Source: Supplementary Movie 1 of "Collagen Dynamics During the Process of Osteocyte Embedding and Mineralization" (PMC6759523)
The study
The authors use live imaging of bone cells from transgenic mice carrying fluorescent collagen, and in some mice a red reporter for preosteocytes/osteocytes, to study how bone cells assemble collagen and become embedded in it.

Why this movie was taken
It is the basic long-term record of the culture model. Primary calvarial cells from 7 to 8 day old mice are grown in osteogenic medium (ascorbic acid and beta-glycerophosphate), with no other treatment. Left panel: GFP-tagged type I collagen, shown in grey (brighter means more GFP-collagen; gamma 0.5 applied). Right panel: DIC of the same field, showing the cell layer. Only the collagen label is shown; whether these cells also carry the red reporter is not stated. Widefield imaging, 20x objective, best focus from 5 optical planes, every 30 min; medium refreshed every 48 h. The printed clock gives days of culture in osteogenic medium, from 3.0 d to 16.7 d. Scale bar 40 µm.

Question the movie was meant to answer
How do the collagen matrix and the cell layer change over about two weeks of osteogenic culture, where in the field, and when?

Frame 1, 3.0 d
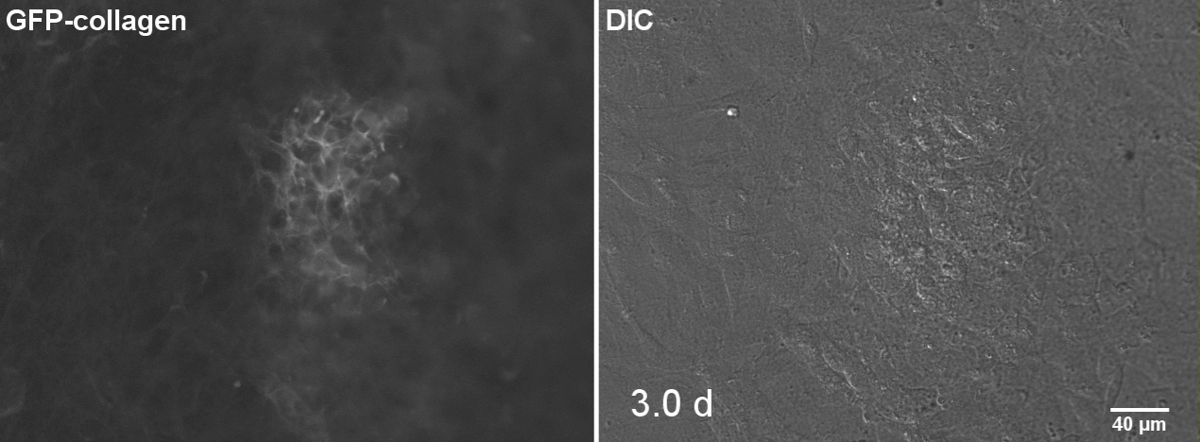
Primary calvarial cells, a mix of osteoblasts and their precursors, are being grown under conditions that let them build bone-like matrix. Osteoblasts make type I procollagen; ascorbate supports the proline and lysine hydroxylation that lets its triple helix fold stably, and after secretion the trimmed molecules assemble into fibrils. Beta-glycerophosphate supplies phosphate for later mineral. In bone, some osteoblasts become surrounded by this matrix and turn into osteocytes. GFP rides on the collagen itself, so its signal can include collagen inside cells as well as assembled matrix. The movie asks where this matrix grows and how the cells reorganise around it over two weeks.

At 3.0 d the layer already looks confluent, but collagen assembly is strongly local. One patch, roughly 90 by 140 µm, carries a mesh of GFP-collagen strands around dark, cell-sized gaps, probably cell bodies with collagen laid down between and around them. The same patch is rough and granular in DIC, suggesting crowded or multilayered cells, perhaps an early nodule. Flatter, elongated cells beside it have only faint wisps of collagen, though they may include cells that express little GFP-collagen. Neither channel labels mineral or osteocyte identity, so the mesh shows early matrix deposition, not yet embedding.

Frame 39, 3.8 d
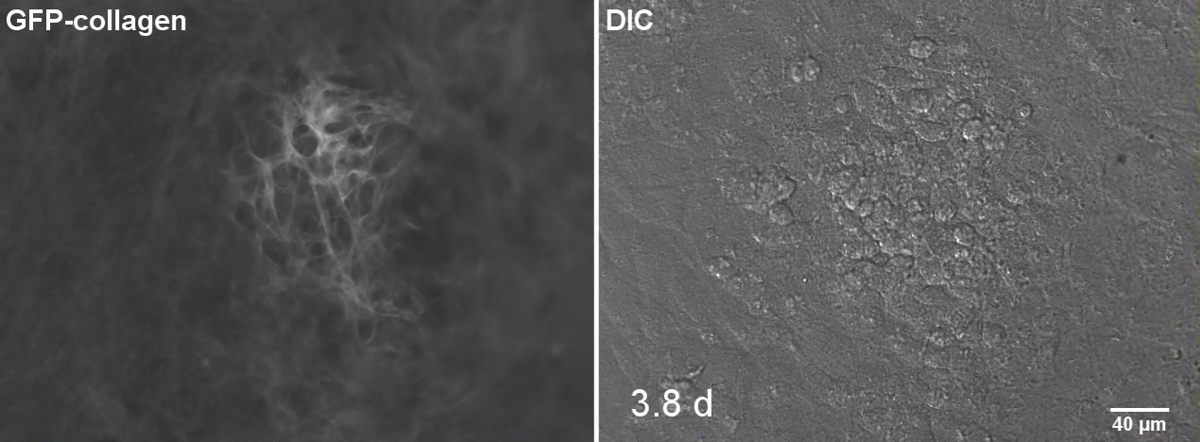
The cells are turning the initial collagen mesh into a more open, cable-like scaffold, so assembly now involves rearrangement as well as deposition. Between 3.0 and 3.4 d the small-meshed network changes quickly. Longer strands then emerge, including a nearly straight cable along the patch's long axis that persists to 3.8 d, while the network spreads to about 130 by 180 µm. Straightening suggests tension: cells probably pull on fibrils through integrins and actomyosin, gathering them into bundles as new collagen is added. One gap about 18 µm wide keeps its collagen rim from 3.1 d onward, consistent with matrix around a cell body, though its occupant cannot be identified here. Faint fibrils also become more widespread in the surrounding layer.

By 3.7–3.8 d many rounded cells stand out in and beside the nodule, after only a few earlier. They could be dividing, detaching or dying, or piling up on top; a shift in DIC focus may also reveal more of them.

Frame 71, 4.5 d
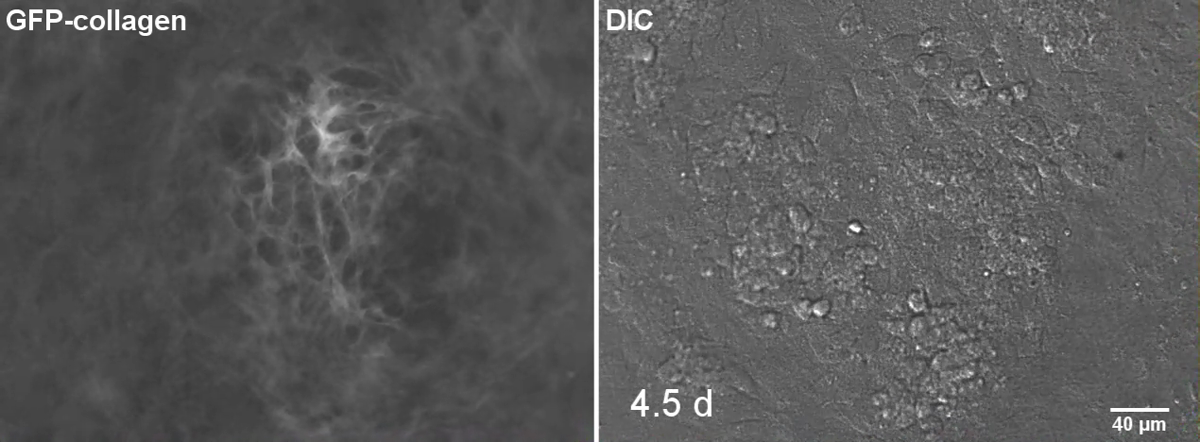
The cells and the matrix are now behaving differently: the cells regroup within hours while the collagen scaffold stays largely in place, shifting only about 3 µm in 16 hours. From 3.9 d the rough crowd over the mesh breaks up, and by 4.2 d cells have gathered into separate clumps beside it and beyond the far end of the long cable, which become more distinct by 4.5 d. The tissue over the mesh's centre now looks flatter. Much of the rounded crowd was therefore mobile and probably lay on top of the collagen, so the early DIC roughness should not be read as embedded cells. Clumping probably reflects migration plus cell–cell adhesion; a few small, refractile bodies may be dying or dividing cells.

The long cable and main junctions persist, suggesting bundles stable enough to outlast cell traffic. Yet the 18 µm gap has narrowed and become less round, consistent with cell traction, new collagen or a departed occupant. About half the rise in surrounding GFP-collagen haze comes in a field-wide step near 3.8–3.9 d, too sudden for deposition; the slower remainder is probably wider deposition plus out-of-focus signal.

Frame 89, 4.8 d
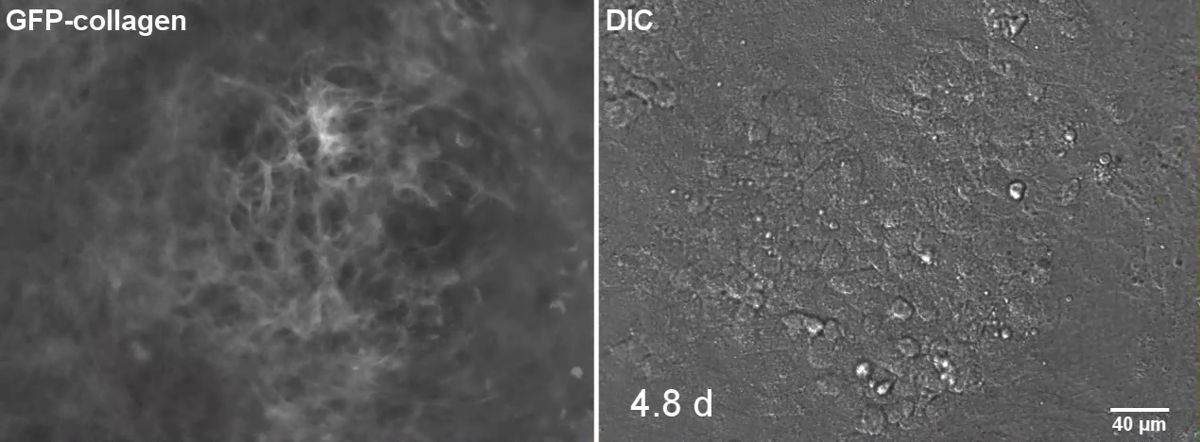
The cells are extending the meshwork outward from the original scaffold, mainly beyond the far end of the long cable. From about 4.6 d, strands there splay into new loops around dark, cell-sized gaps, and by 4.8 d similar gaps appear in formerly diffuse collagen alongside, giving a network about 200 µm across. Local secretion and assembly around cell bodies probably combine with cells pulling existing fibrils into rims. The final sharpening is abrupt and comes with a field-wide fall in GFP signal of about a sixth, so clearer optics contribute.

The cable, present until 4.7 d, is no longer one continuous straight strand, which qualifies the earlier idea of a stable bundle: cell traction may have split or bent it, or part may have left the focal plane. The brightest junction persists.

The cell clumps prove temporary. They loosen around 4.6–4.7 d as many bright, rounded cells appear, but their main clearance falls within one hour at 4.8 d, in the same step as the GFP dimming, leaving a flatter layer. A medium refresh would do both, rinsing away weakly attached cells; respreading could account for some, and earlier rounding may include dying cells. Division is not resolved.

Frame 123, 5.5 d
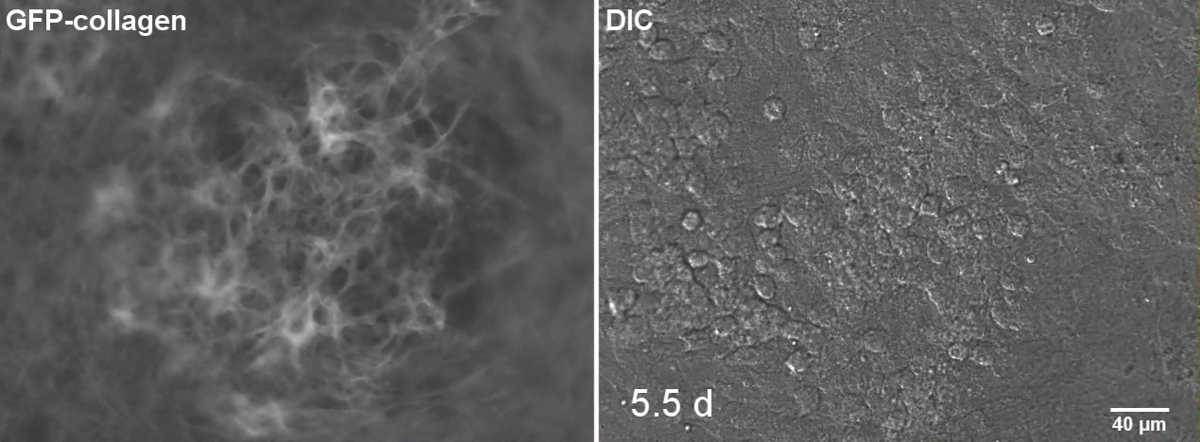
The cells are now building matrix at several new sites, so the nodule grows by adding foci as well as extending its first mesh. Between about 5.0 and 5.3 d, diffuse GFP-collagen on the side that had lagged condenses into bright knots with radiating strands. The lower junction thickens into a rim around a dark, cell-sized gap, and loops reach outward at the opposite upper edge. The network is now roughly 250 µm across. From 5.3 to 5.5 d these sites mainly hold their pattern, suggesting quick initial organisation followed by slower reinforcement. The star shapes suggest local secretion combined with cells pulling fibrils inward.

Rounded, cobblestone-like cells crowd the same flank from about 5.1 d, at nearly the same time as the foci appear, so which leads is unclear. They may be secretory osteoblasts, but nothing here identifies them.

Many gaps in the older mesh persist from 4.8 d with modest reshaping, making a focus change alone an unlikely source of that pattern. Lasting gaps fit cells settled within matrix, but do not show osteocyte embedding.

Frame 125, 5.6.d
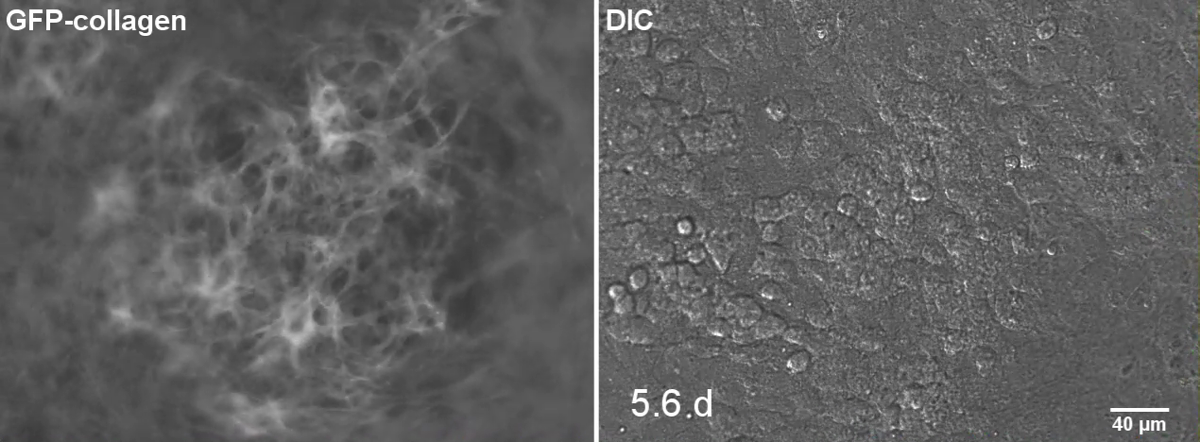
The collagen scaffold holds its shape over this single hour while cells continue to shift around it, again separating fast cell rearrangement from slower matrix change. The star-shaped foci on the newer flank, the thick rim at the lower junction and most cell-sized gaps keep their positions. GFP-collagen brightens by about a tenth across the whole field at once, which is too fast and too even to be new fibrils. Small changes in gap outline could reflect local cell pulling, but are too slight to separate from focus.

On the newer flank, the cobblestone-like cells form more sharply bounded groups, and several bright, rounded cells sit on or beside them, at different positions from those at 5.5 d. They could be rounding for division, loosening or dying; no completed division is visible. Cells that move this much in an hour without disturbing the collagen probably lie mostly above the mesh or grip it only weakly, although an hour is short for matrix to respond. The interval is therefore too brief to test whether reinforcement of the new foci is slow.

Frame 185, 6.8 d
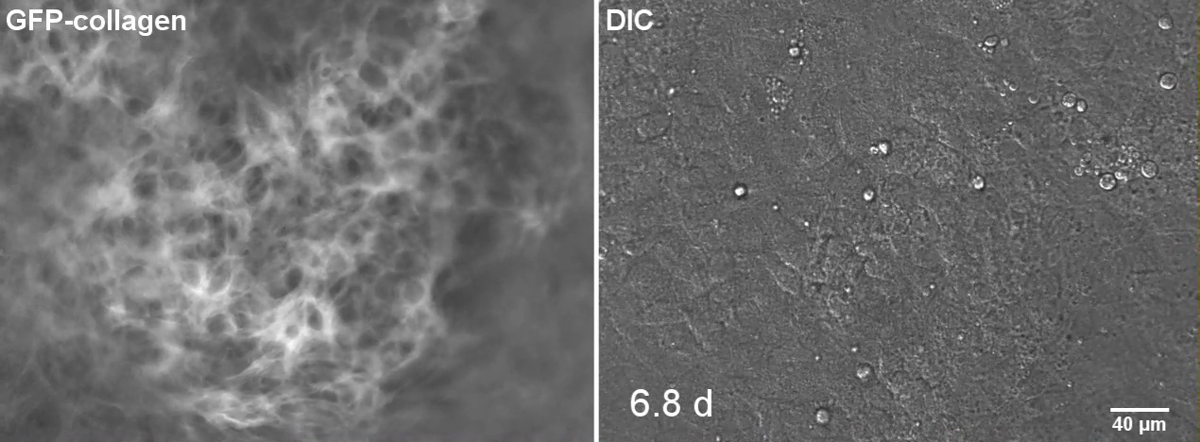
The cells are now reinforcing the established collagen scaffold, the slower phase that follows focus formation. GFP-collagen rises fastest from 5.6 to 5.8 d, partly because the whole field brightens and the cells above flatten, then gradually to 6.6 d, while the main junctions and the lower rim stay put. The gain is larger in the nodule, especially its newer flank, than outside, so local deposition is likely. Strands thicken and a cell-sized gap on the flank becomes clearly outlined by about 6.2 d, with cell bodies probably keeping such gaps open. The further rise at 6.8 d, with many more sharp gaps along the upper edge, is quicker and may partly reflect focus. Outside the nodule, thin strands converge on a separate new focus from about 6.0 d.

The cobblestone-like groups shrink at 5.8 d and are largely gone by 6.0 d, leaving a flatter layer while their collagen remains. Another nodule culture in this study flattens over the same clock times, so the response is probably culture-wide respreading rather than local loss; embedding is not shown. Rounded cells and clusters of small vesicle-like bodies appear by 6.8 d, possibly dying or detached cells, without matching collagen loss.

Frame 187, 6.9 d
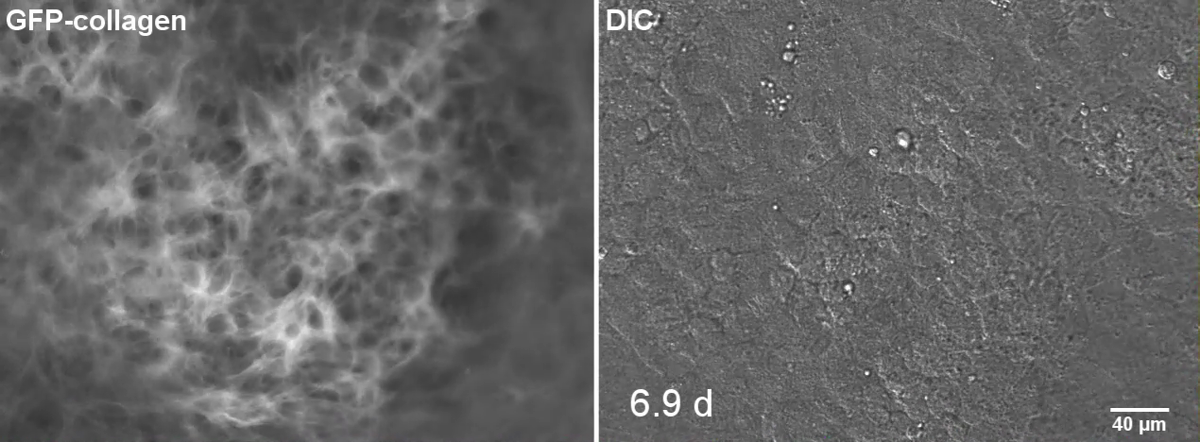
The collagen scaffold holds steady over this single hour while many of the loose, rounded cells and vesicle-like bodies leave the layer. The separate new focus outside the nodule, the lower rim and most cell-sized gaps keep their places. The sharp gaps along the upper edge also persist, so a passing focus change is a weaker explanation for them, though true growth is still unproven.

The rounded cells beside the nodule's upper flank are mostly gone, and the vesicle clusters have thinned. GFP signal drops by about a fifth across the whole field in the same step, collagen-poor areas included, much as it did 49 hours earlier at 4.8 d. That spacing matches the 48 h medium schedule, so a refresh probably rinsed away weakly attached cells and debris that sat on top of the matrix, and the dimming is not collagen loss. A few rounded cells remain, and the layer beneath looks intact, with more distinct texture and cell edges. Cell death before the rinse remains possible but is not shown.

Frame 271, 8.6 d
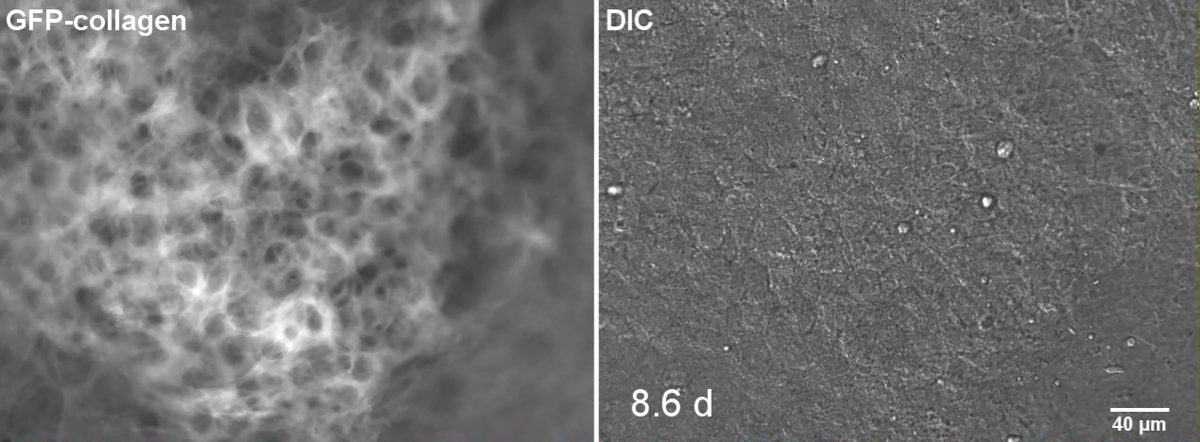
The cells are consolidating the collagen into a more continuous honeycomb, reinforcing the existing nodule more than starting new sites. GFP-collagen rises gradually, and rims fill in around cell-sized gaps across the older mesh and newer flank, most clearly from 8.0 to 8.6 d. The network also stops moving: fibril displacement falls from about 0.12 µm per hour before 7.8 d to about 0.04 afterwards, and most gaps stay in place, as expected if denser, interlinked collagen resists cell pulling. Cells probably occupy many gaps and keep adding fibrils around themselves, perhaps an approach to embedding, though their identity and enclosure are unproven. Thin strands also outline larger gaps beyond the nodule's lower flank, while the separate focus persists.

The cells themselves pass through another rounded, cobblestone-like episode: it begins by 7.2 d, about seven hours after the probable medium refresh, peaks near 7.5 d, fades from 7.7 d and is gone by 8.0 d. The 5.5 d episode followed the 4.8 d clearance by a similar delay, and another nodule culture in this study rounds near 7.5 d and flattens by 7.9 d, so a culture-wide, reversible response to fresh medium is likely. Flank collagen blurs at the peak, so focus may exaggerate it, but the scaffold survives.

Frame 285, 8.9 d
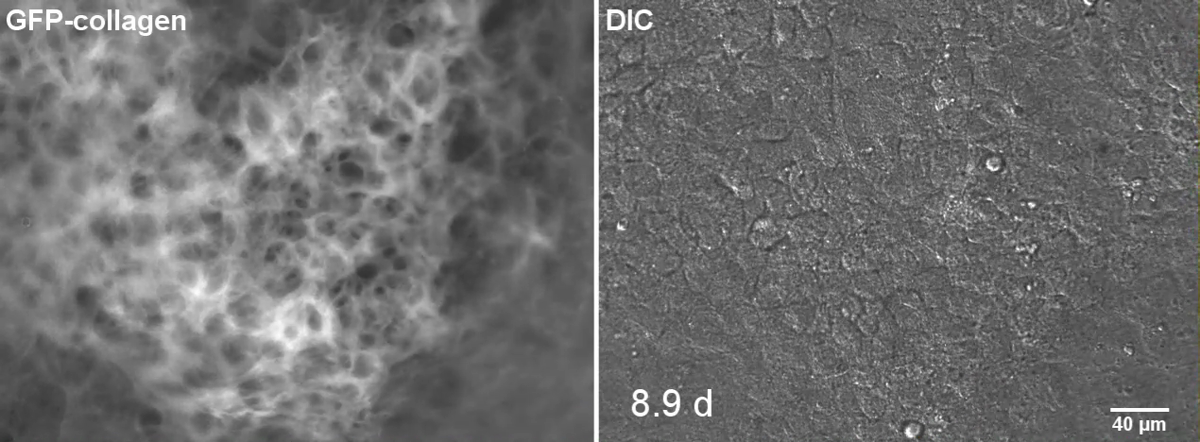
The collagen scaffold is in a holding phase over these roughly seven hours, while the first mineral probably appears in the older matrix. By 8.9 d a granular, refractile patch stands out over the flank edge of the original mesh, with a second, smaller one beside it. The study's own annotated version of this field begins marking this spot as mineral at this time, although nothing here labels calcium. Mineral starting at a few points in older matrix fits nucleation that needs mature collagen.

Most cell-sized gaps, the bright double-gapped rim low in the nodule, the star-shaped junction beside it and the separate outside focus keep their shape, and fine strands still cross some gaps. On the newer flank, several gaps look darker and more sharply bounded by 8.9 d, probably from focus. GFP signal falls by about a tenth across the whole field at 8.9 d, 49 hours after the previous drop, so another medium refresh is likely and no collagen loss is implied.

From about 8.8 d, and clearly at 8.9 d, cell outlines emerge across the nodule, perhaps the start of another cobblestone-like episode. Loose rounded cells change position without disturbing the collagen.

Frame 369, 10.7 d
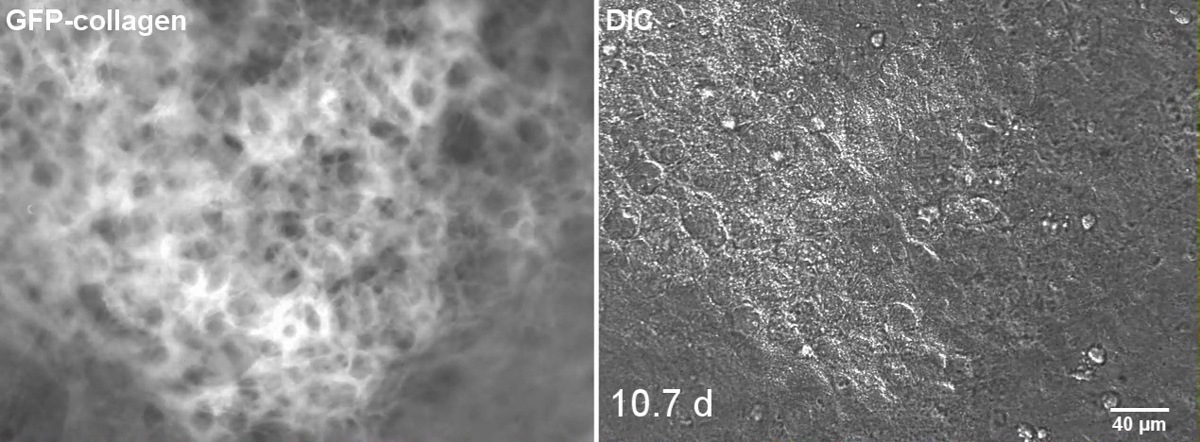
The nodule is changing its material properties as mineral probably spreads through its established collagen. The patch first seen at 8.9 d never clears, a second appears on the opposite side of the nodule by about 9.9 d, and from 10.0 d such foci multiply and merge. Coarse, refractile granularity covers only a few percent of the field at 9.9 d but more than half by 10.7 d, sharply edging some cell-sized contours and largely sparing collagen-poor tissue outside. Scattered starts that merge suggest independent nucleation sites; in other work, mineral begins in osteoblast-derived matrix vesicles (PMC9456179). The study's annotated version of this field marks these patches as mineral, although calcium is not labelled here.

The cobblestone-like state peaks around 9.2–9.4 d and fades by 9.8–10.0 d, again following the probable medium refresh at 8.9 d.

Meanwhile, cells largely preserve the scaffold. The small round gap in the lower rim stays about 7–8 µm wide, so no closure is shown, and new rims link the nodule toward the outside focus. From 9.5 d the network contracts slightly, by about 1–2% along each axis. GFP-collagen over the nodule rises by about a quarter from 10.0 to 10.5 d, against a tenth outside, from added or compacted collagen or haze. Loose rounded cells and vesicle clusters return by 10.7 d.

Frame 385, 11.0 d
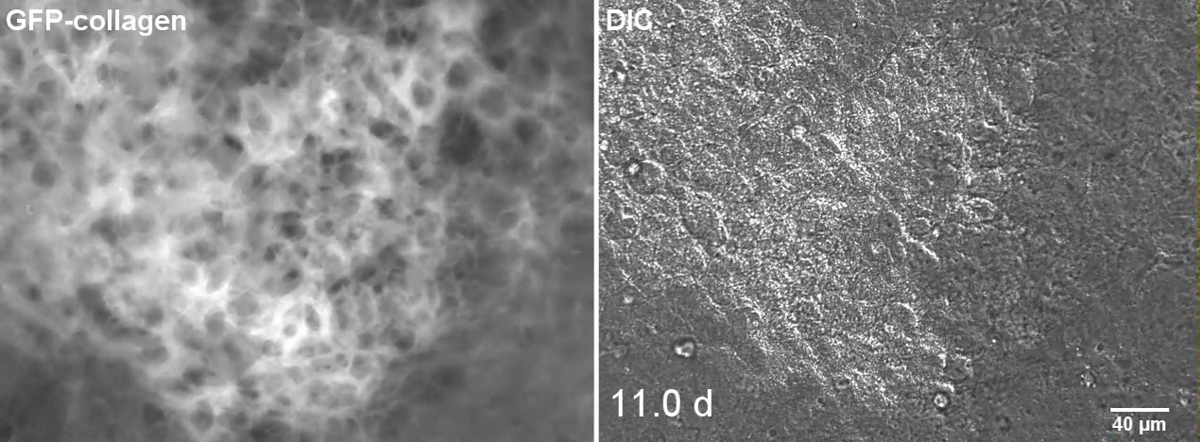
The nodule's mineralising phase continues: the coarse, refractile granularity becomes denser and more continuous over these eight hours, filling in toward the lower tip and the upper flank. It still stops near the edge of the collagen-rich tissue, while the layer outside stays comparatively smooth. Ridges and curved, cell-sized contours within it hold their places as loose bodies come and go, so the texture belongs to the nodule rather than to drifting debris. Mineral spreading from the earlier foci through mature collagen is the likeliest reading, though calcium is not labelled here.

The cells meanwhile leave the scaffold almost unchanged. The small ring in the lower rim and most gaps persist, with no clear gain in GFP-collagen, so the optical change does not depend on a matching burst of collagen deposition.

Most rounded cells and vesicle clusters beside the nodule are gone by 11.0 d, when GFP signal also falls by about a tenth across the whole field, 50 hours after the previous drop. A medium refresh probably explains both, although some bodies leave shortly before the dimming. No new cobblestone episode is evident yet.

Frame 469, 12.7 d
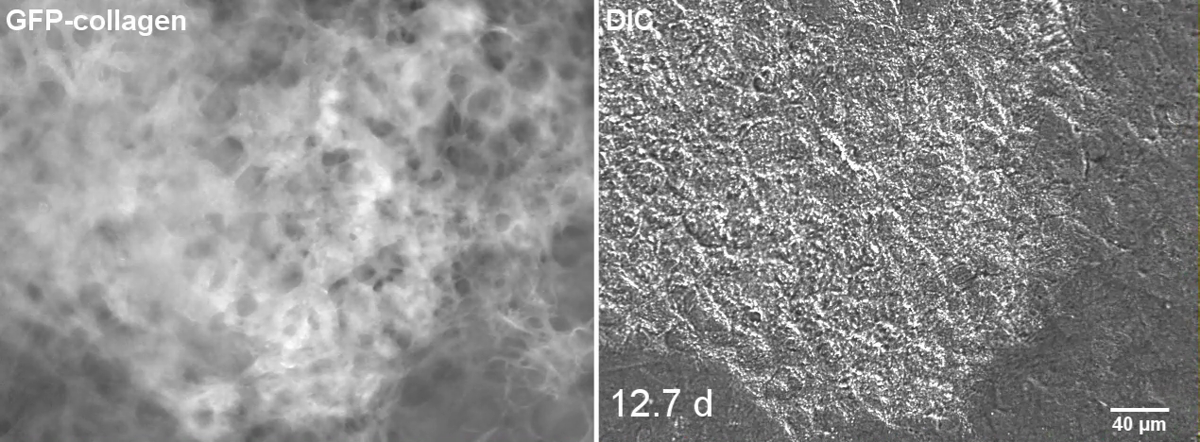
The nodule's probable mineralising zone is now expanding outward, while cells lay down new collagen beyond its edge. The refractile granularity coarsens most quickly from 11.0 to 11.6 d, then its front creeps roughly 40–60 µm into the outer flank by 12.7 d, leaving collagen-poor tissue smooth. It enters territory where GFP-collagen rims already existed, as expected if mineral follows matrix, though no mineral label confirms this.

Over the older mesh, many gaps blur into a brighter haze from about 11.6 d. Collagen could be filling in over the cells, perhaps a step toward embedding, but thicker matrix, light scattering by mineral or focus could also hide gaps.

Beyond the flank, a curved strand at 11.3 d gives way to a straight fibre by 11.6 d, which persists and gains fine radiating fibrils, consistent with cell traction and fresh assembly. Small bright GFP bodies nearby at 11.6 d are gone by 11.9 d, possibly debris or collagen-carrying cells. No cobblestone episode appears, weakening the 48 h pattern, although the coarse texture could mask one.

